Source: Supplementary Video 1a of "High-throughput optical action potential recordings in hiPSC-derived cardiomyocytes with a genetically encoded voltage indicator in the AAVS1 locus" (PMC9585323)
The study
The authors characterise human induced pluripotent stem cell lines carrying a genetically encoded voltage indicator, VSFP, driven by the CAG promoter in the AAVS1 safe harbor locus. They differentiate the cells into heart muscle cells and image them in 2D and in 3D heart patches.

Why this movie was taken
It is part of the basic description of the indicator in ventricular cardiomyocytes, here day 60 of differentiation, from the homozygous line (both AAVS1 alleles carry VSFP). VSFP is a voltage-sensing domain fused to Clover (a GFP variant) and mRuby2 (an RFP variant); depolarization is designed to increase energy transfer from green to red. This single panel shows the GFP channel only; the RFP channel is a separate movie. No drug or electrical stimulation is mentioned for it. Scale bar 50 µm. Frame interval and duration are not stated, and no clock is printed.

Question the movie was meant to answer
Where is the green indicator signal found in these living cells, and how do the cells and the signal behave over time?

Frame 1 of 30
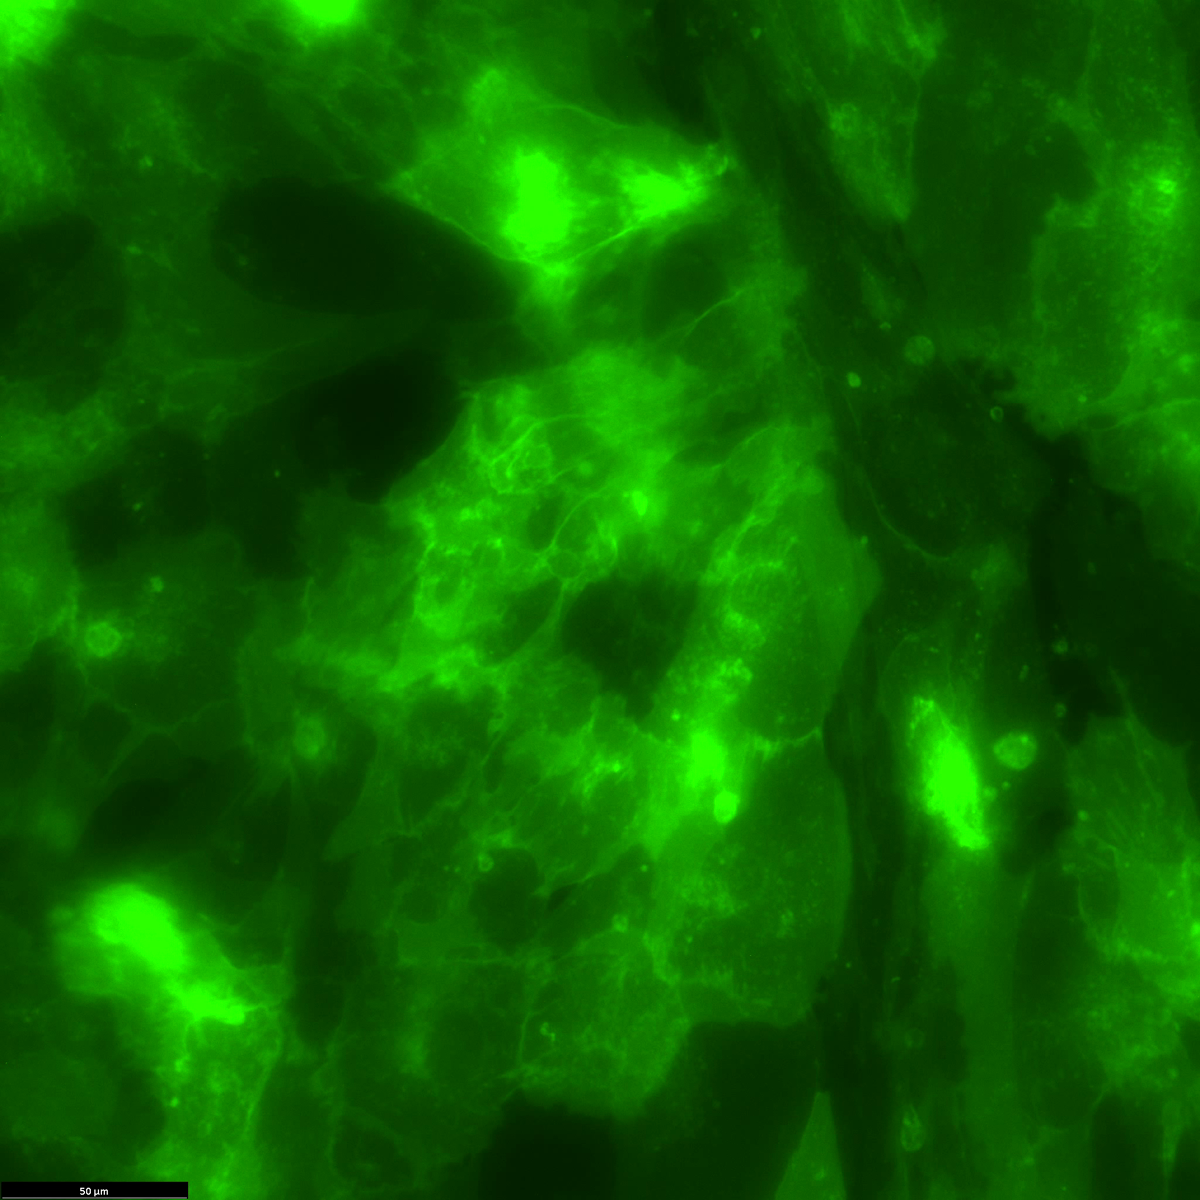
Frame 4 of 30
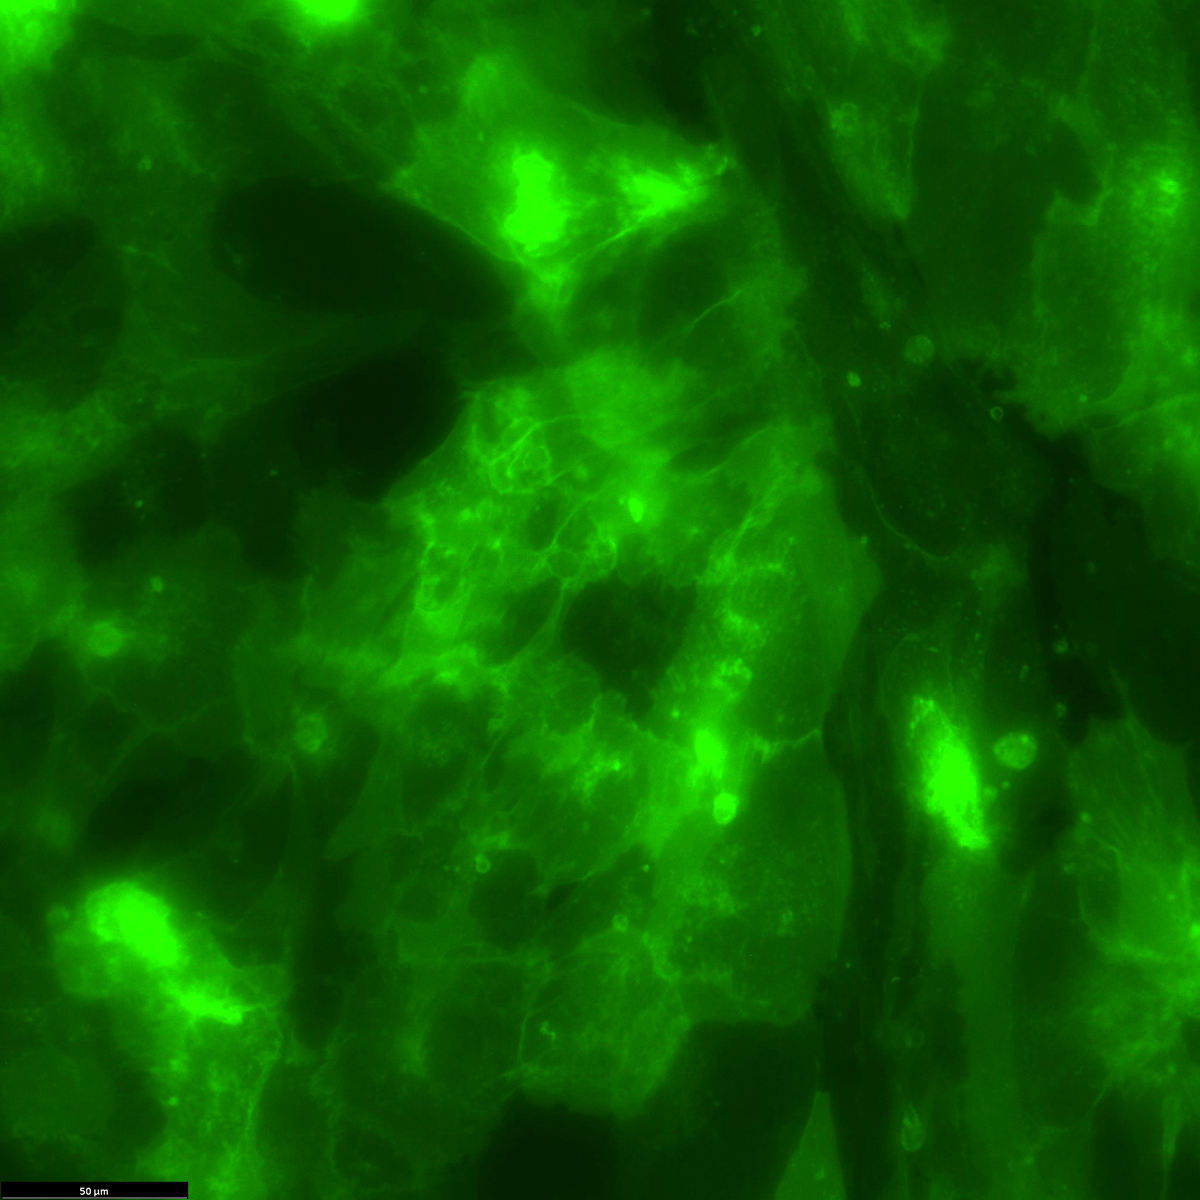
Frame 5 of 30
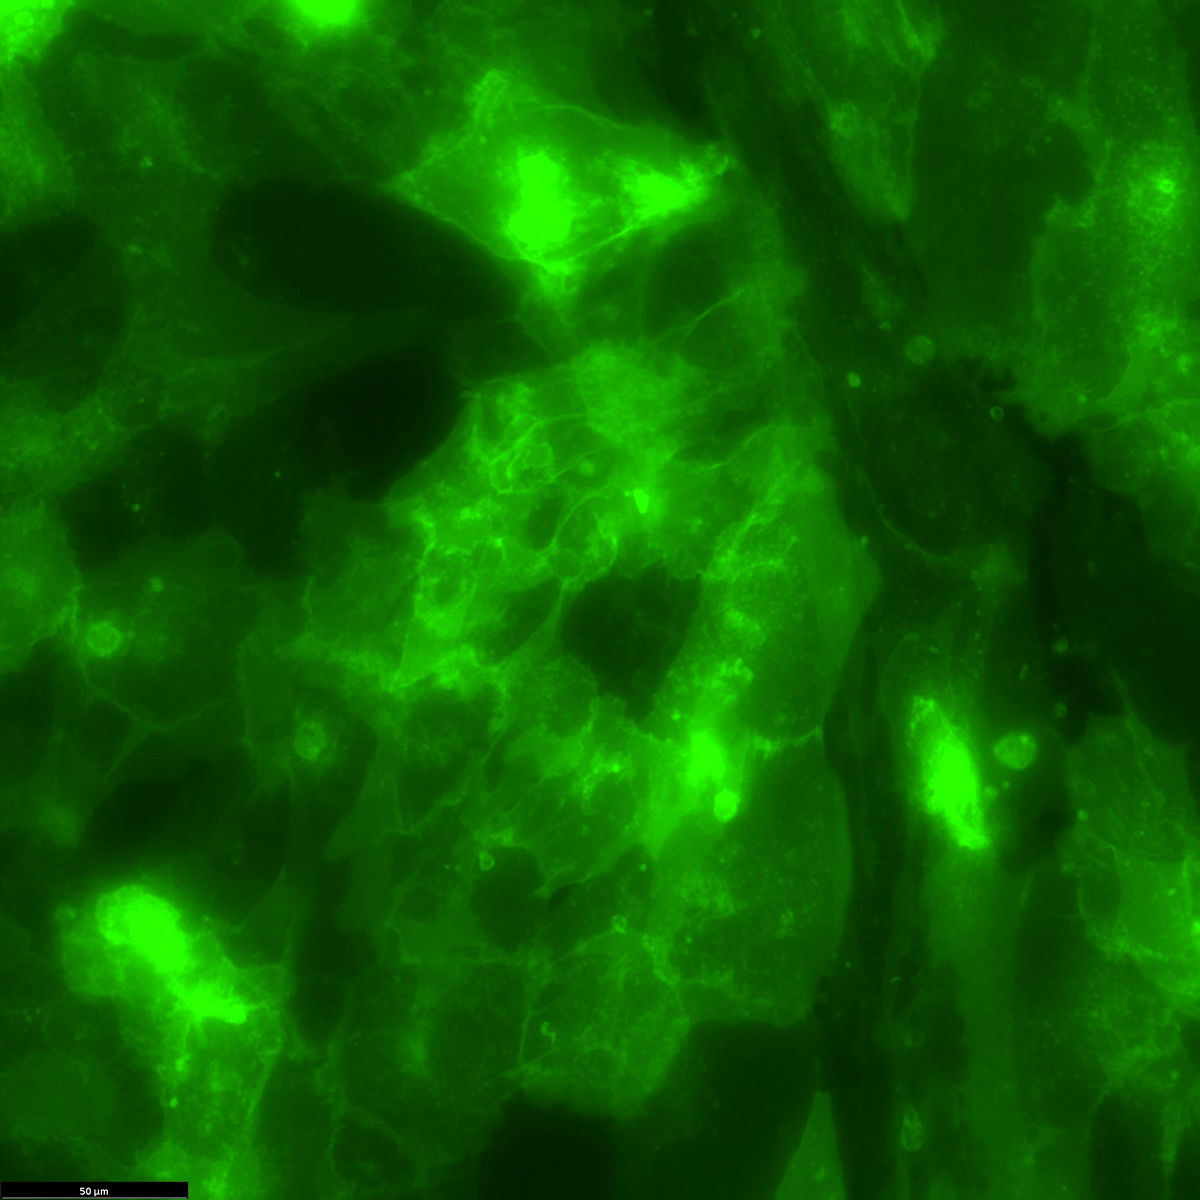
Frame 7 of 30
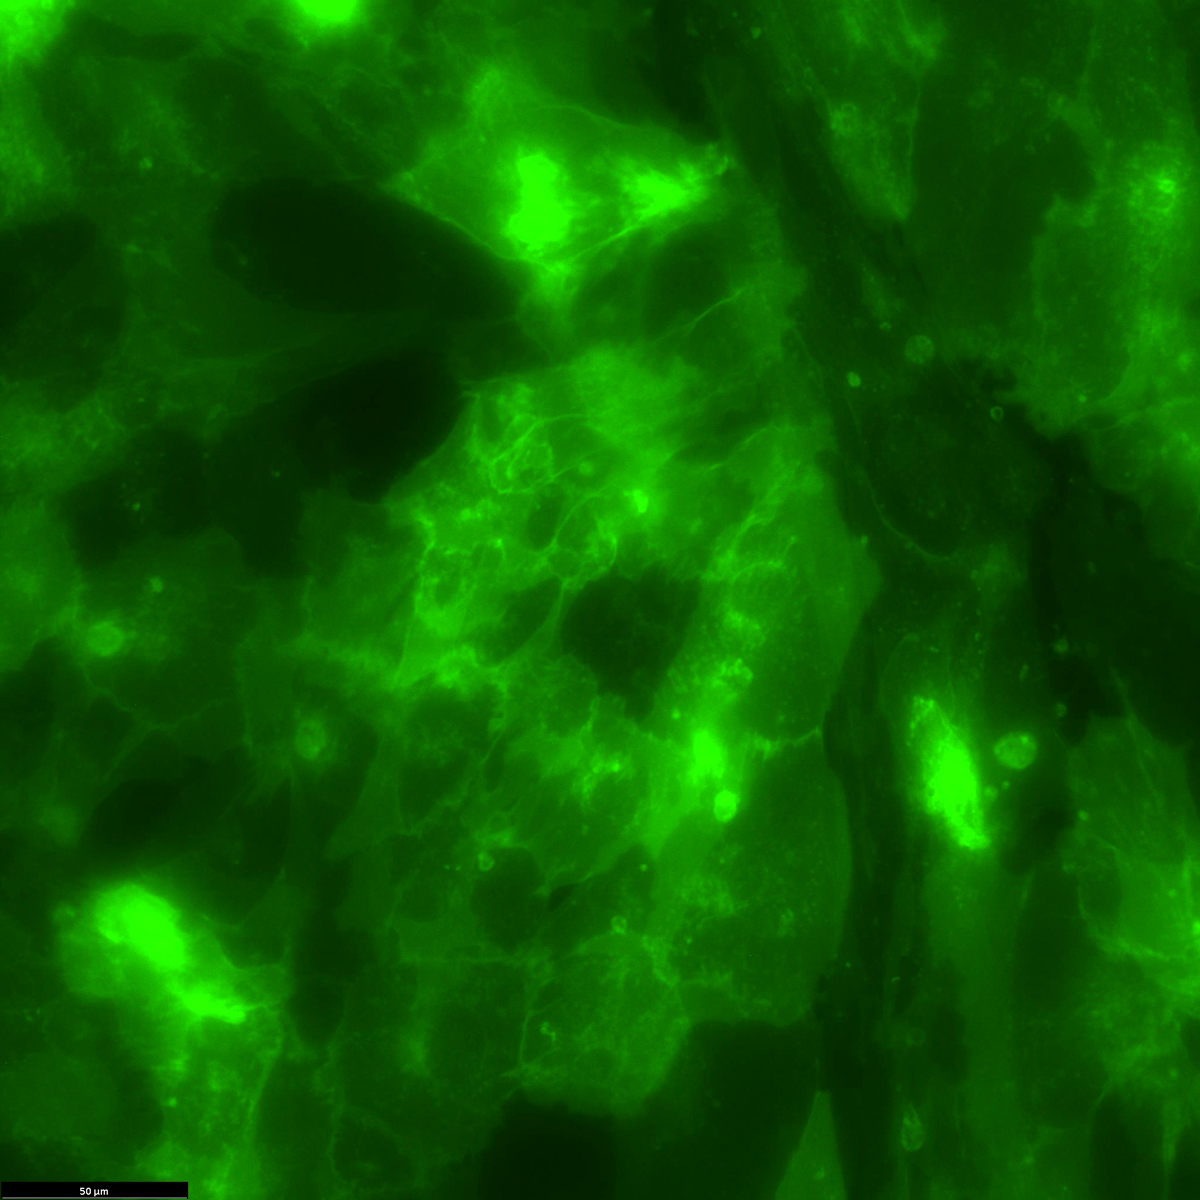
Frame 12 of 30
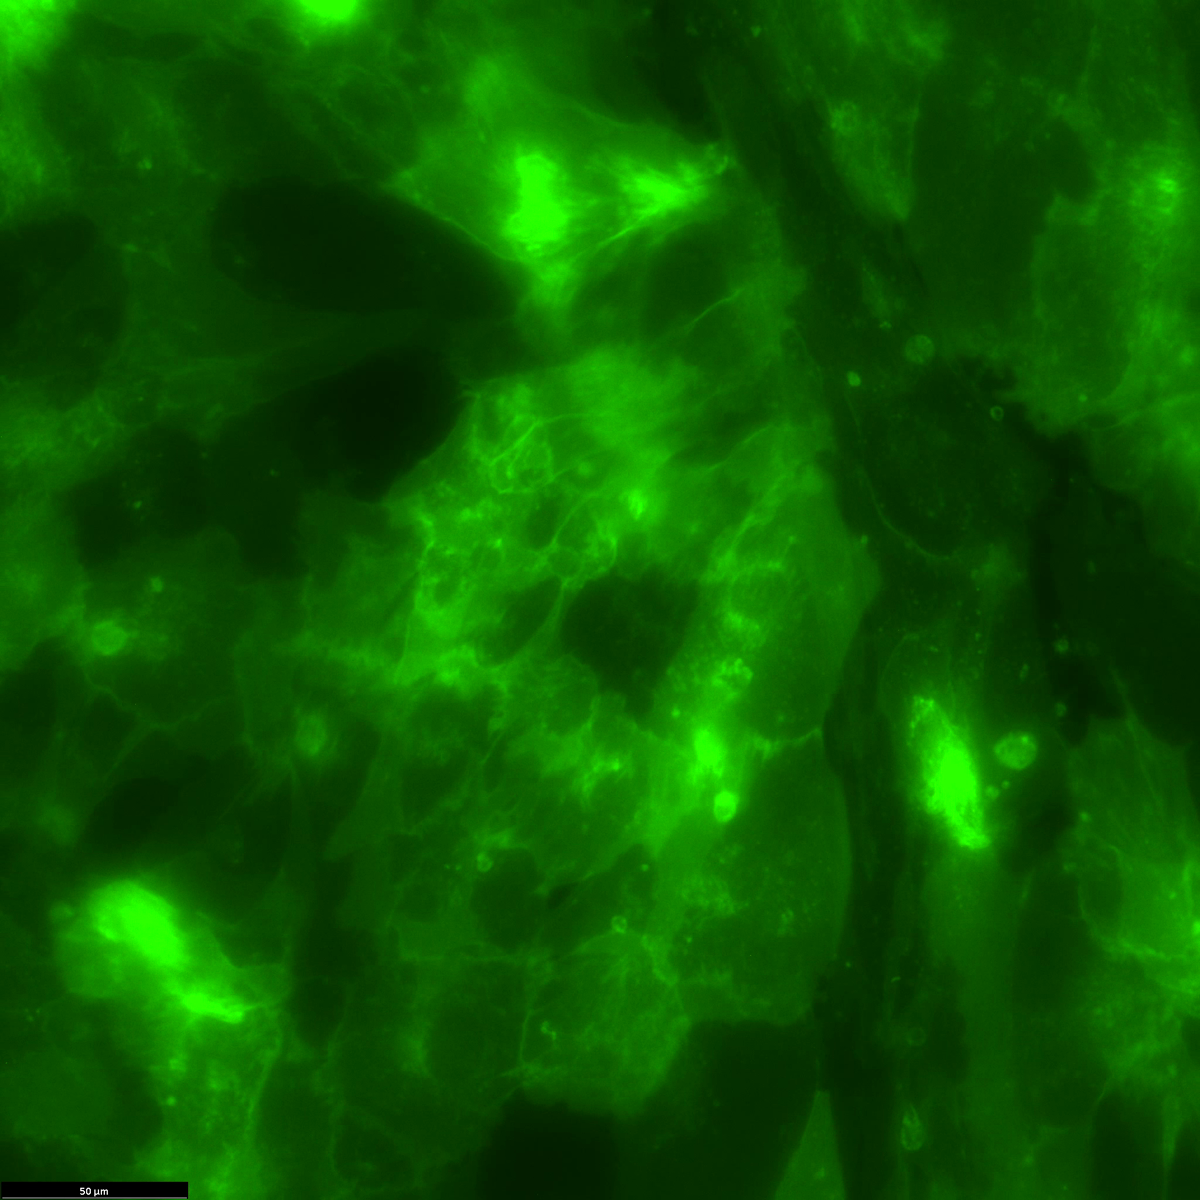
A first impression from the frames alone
The scattered active frames fall on a hidden near-regular comb, about 7 steps per 18 frames, as an aliased periodic beat would. The notes found events one to four frames apart and judged rhythm unreadable. The active frames (1, 4, 7, 9, 12, 14, 17, 19, 22, 25, 27, 30, counting weak residual recoil at 1 and 17 and the faint onset at 30) all match a comb spaced about 2.57 frames. Only 15 and the weak residual at 24 lie beside it. If the true beat advances about 0.61 cycle per frame, plus any whole number of cycles, sorting frames by that phase gives: barely moved and dim (7, 25), early shortening (12, with faint 30), near peak (4, 22, 27), late recoil (9, 14, 1), last residual (24). That is the order excitation-contraction coupling requires. Frames 18 apart repeat well: 7 and 25 are both onset-like, and 4 and 22 are both near peak. The opposite alias, 0.39 cycle per frame, would put voltage after contraction, which is implausible. So the sheet may beat nearly regularly, and the movie may hold one strobed beat cycle. The comb was fitted afterwards to few events and assumes an even frame interval, so it is a hypothesis.

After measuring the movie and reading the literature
Slow camera hides a near-regular heart-cell beat
A sheet of stem-cell-derived heart cells that seems to twitch at random is probably beating mostly regularly but filmed too slowly: in the green movie 11 of 14 active frames fit one hidden rhythm, the red movie of the same field fits it in 8 of 10, and most misfits lie in one short stretch in the middle.

The heart-cell sheet contracts, and its green voltage signal dims, in scattered single frames. The first reader proposed a near-regular beat hidden by slow filming. Two needed tests cannot be run: there are no frame times and no fast recording of this field.

The events are real and not drift. By phase, 13 of 14 listed green frames fall in one band, though the comb was fitted to them; by beat stage 11 of 14 agree. Frames 15, 17 and 19 do not. Green alone is marginal: best frequency 0.391 cycle per frame, p 0.059; dimming p 0.15. Event times without amplitudes and string-length tests do not support the comb against random frames.

The red movie of the same field is the independent test. It beats in different frames, yet peaks at 0.393, and green predicts it with one free offset, r 0.59, p 0.014. Eight of ten red active frames fit; 16 and 17 do not, and four quiet red frames lie where beats are expected. Red event times alone are not significant. Dropping frames 15-19 raises prediction to 0.85, the best of 25 possible windows, p 0.0025 after allowing for that choice.

Order gives direction. Depolarisation lowers green (Fig 1E) and should lead shortening. At 0.61 cycle per frame it does (rho 0.65, n = 11, p 0.029), and only 1.25% of trial frequencies do as well. At 0.39 the order reverses. The patch movies are a positive control: both colours peak near 0.216, and green frames pass from dimming to recoil in phase order.

How regular is it? Not perfectly. Simulations with evenly spread jitter match the spectral strength best at interval CV 0.1-0.15, while very regular trains give too strong a peak and strongly irregular ones (0.3 or more) match both channels in about 1% of runs. No even-jitter model also reproduces the 18-frame repeats well. A regular rhythm with one local disturbance fits better, by inference. Motion there has the usual sheet-wide pattern, so an early or extra beat is possible, but a camera timing fault is not excluded, and there is one episode only.

The paper does not analyse these movies for rhythm. Its separate fast recordings look regular. Near-regular beating of hiPSC clusters and phase sorting of heart images are known. For this sheet, then, most of the apparent irregularity is probably a sampling effect; the absolute rate and the cause of the disturbance remain unknown.

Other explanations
(a) Evenly jittery or irregular beat, no special stretch (about 17%): CV 0.1-0.2 matches the observed R2 and frequency agreement in 6-14% of simulations, CV 0.3-0.5 in about 1%. Moderate jitter cannot be excluded; strong irregularity is unlikely.
(b) Chance comb (about 5%): green alone permits it, but red prediction (p 0.014; 0.0025 with window correction) and stage order (p 0.029) speak against it.
(c) Un-aliased beat every 2.57 frames (about 3%): same spectrum; reverses voltage and shortening (rho -0.63 is the sign-flipped linear fit) and would need a red delay longer than one frame (inference).
(d) Uneven frame times: untestable. It could explain 15-19, though the sheet returns to the same phase afterwards and the patch fits a uniform clock.
(e) Drift, focus or display pulses: rejected; strong frames share one local pattern (r 0.88-0.99) and drift is 0.56 px.
(f) Subharmonics at 0.197 and 0.305 are near-ties in two-harmonic fits, not excluded.

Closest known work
PMC4263077 (passages opened), nearest for the method: retrospective gating sorts free-running frames by cardiac phase, including by string-length minimisation; it uses deliberate series of hundreds of frames at 50-120 frames per second of hearts. PMC6773847 (passages opened), nearest for the rhythm: 19 spontaneously beating hiPSC clusters, mean interval CV 0.030, 1.26 Hz, 37 C, by electrodes. PMC9585323 (opened): regular fast traces of the same cells. PMC6340645: abstract opening only. Five searches showed no phase sorting of an undersampled VSFP movie. What is left as new: only that these particular movies contain a recoverable strobed beat, plus the unexplained 15-19 stretch.

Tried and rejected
Global periodogram of green alone: marginal. String-length periodograms: 0.134 preferred for joint green, dimming and red; green contraction alone picks 0.389 with p 0.26; none supports the comb. Red event times by vector strength: not significant. Red brightness as a voltage readout: within about 0.5%, no clear link to motion. Patch red beat-stage order: frame 44 breaks it. Circular-shift null for red: uninformative because the free offset absorbs shifts. Separate regional rhythms: none. My earlier statement that interval variation is near 0.1 or below is withdrawn: uniform-jitter simulations fit best at about 0.1-0.15. A check returned nothing and was rerun as a check.

